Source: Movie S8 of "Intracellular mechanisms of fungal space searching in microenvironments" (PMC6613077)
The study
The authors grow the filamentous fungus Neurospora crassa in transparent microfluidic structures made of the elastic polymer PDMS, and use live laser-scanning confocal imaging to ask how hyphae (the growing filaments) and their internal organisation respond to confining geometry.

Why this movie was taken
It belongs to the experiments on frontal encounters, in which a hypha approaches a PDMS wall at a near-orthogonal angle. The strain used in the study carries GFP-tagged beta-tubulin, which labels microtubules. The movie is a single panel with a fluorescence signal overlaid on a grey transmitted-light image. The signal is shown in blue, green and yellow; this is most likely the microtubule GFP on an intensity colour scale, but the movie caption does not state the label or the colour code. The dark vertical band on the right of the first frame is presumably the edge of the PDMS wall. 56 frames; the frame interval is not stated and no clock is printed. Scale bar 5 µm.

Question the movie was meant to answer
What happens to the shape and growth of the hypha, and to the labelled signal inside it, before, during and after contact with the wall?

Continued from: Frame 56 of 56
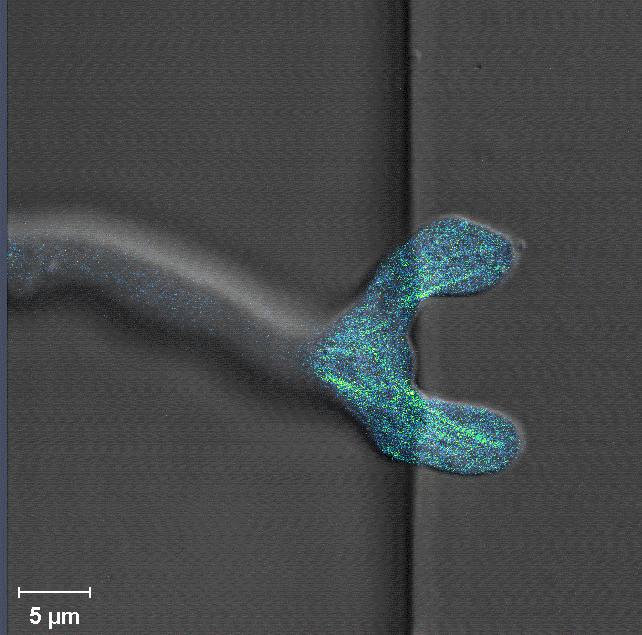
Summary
A Neurospora hypha grows by adding wall at one soft apex, where turgor provides expansion and polarised vesicle supply sets direction. Times are frame numbers, since the interval is not stated. In frames 1–25 the hypha extends about 1.2 µm per frame, meandering without slowing as it nears the PDMS. At contact, around frame 25, forward advance falls to 0.3–0.4 µm per frame and the tip blunts. By frame 29 continued growth bows the tube sideways, and the PDMS edge in front of the apex begins to yield, bowing by about 0.8 µm by frame 36. From frames 29 to 43 the apex spreads along the wall, its contact face widening from about 5 to 13.5 µm, while the shaft behind keeps its width. Growth then concentrates at the two corners, where rounded lobes pass the edge from about frame 38. By frame 50 these are separate tips growing forward, nearly parallel to the parent's heading, and by frame 56 both extend just over 7 µm past the PDMS edge. The presumed microtubules run lengthwise, splay progressively within the flare from about frame 33, then form streaks along both branches. Vesicles and the Spitzenkörper are not labelled, so their redistribution is inferred.

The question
The movie answers clearly for shape and growth, partly for the label. Before contact, one tapered tip grows steadily with lengthwise streaks (frames 1–25). During contact, the tip blunts, the shaft bows, the PDMS edge dents and the apex flares (frames 27–43). Afterward, the apex has divided into two tips of similar length that resume the original direction, and the wall between them stops growing (frames 50–56). Signal persists throughout: streaks reach the flattened tip at frame 29, diverge within the flare from about frame 33, and enter both branches by frame 53. Label identity, focus changes and the unstated interval prevent firm claims about microtubule number, turnover or true speed. One hypha also cannot show how typical this outcome is.

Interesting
First, the lobes extend beyond the PDMS edge, focus at another depth from the shaft, and follow the parent's course (frames 50–56). The authors read this as penetration of the soft PDMS with directional memory. The early dent fits penetration, but entry into a gap beside the elastomer is not excluded, and the wall's perpendicular nearly coincides with the parent's heading. Z-stacks with labelled PDMS, and oblique encounters, would test both points.

Second, the shaft bows while the apex is pinned (frames 27–31), then settles as the flare widens and the wall dents. Growth force may bend the tube until sideways expansion and indentation relieve it. The bowing is clear, the relief is a guess. Force-sensing pillars, or stiffer and softer PDMS, could test it.

Third, streaks diverge gradually as the flare widens, by about 15–20° around frames 33–36 and 40–55° by frames 41–43, with no clear lag behind the corners and before the lobes appear. Microtubules may guide the new sites, follow the changing shape, or both; the movie does not give an order. Imaging tubulin with a Spitzenkörper marker, and depolymerising microtubules at contact, would separate these possibilities.

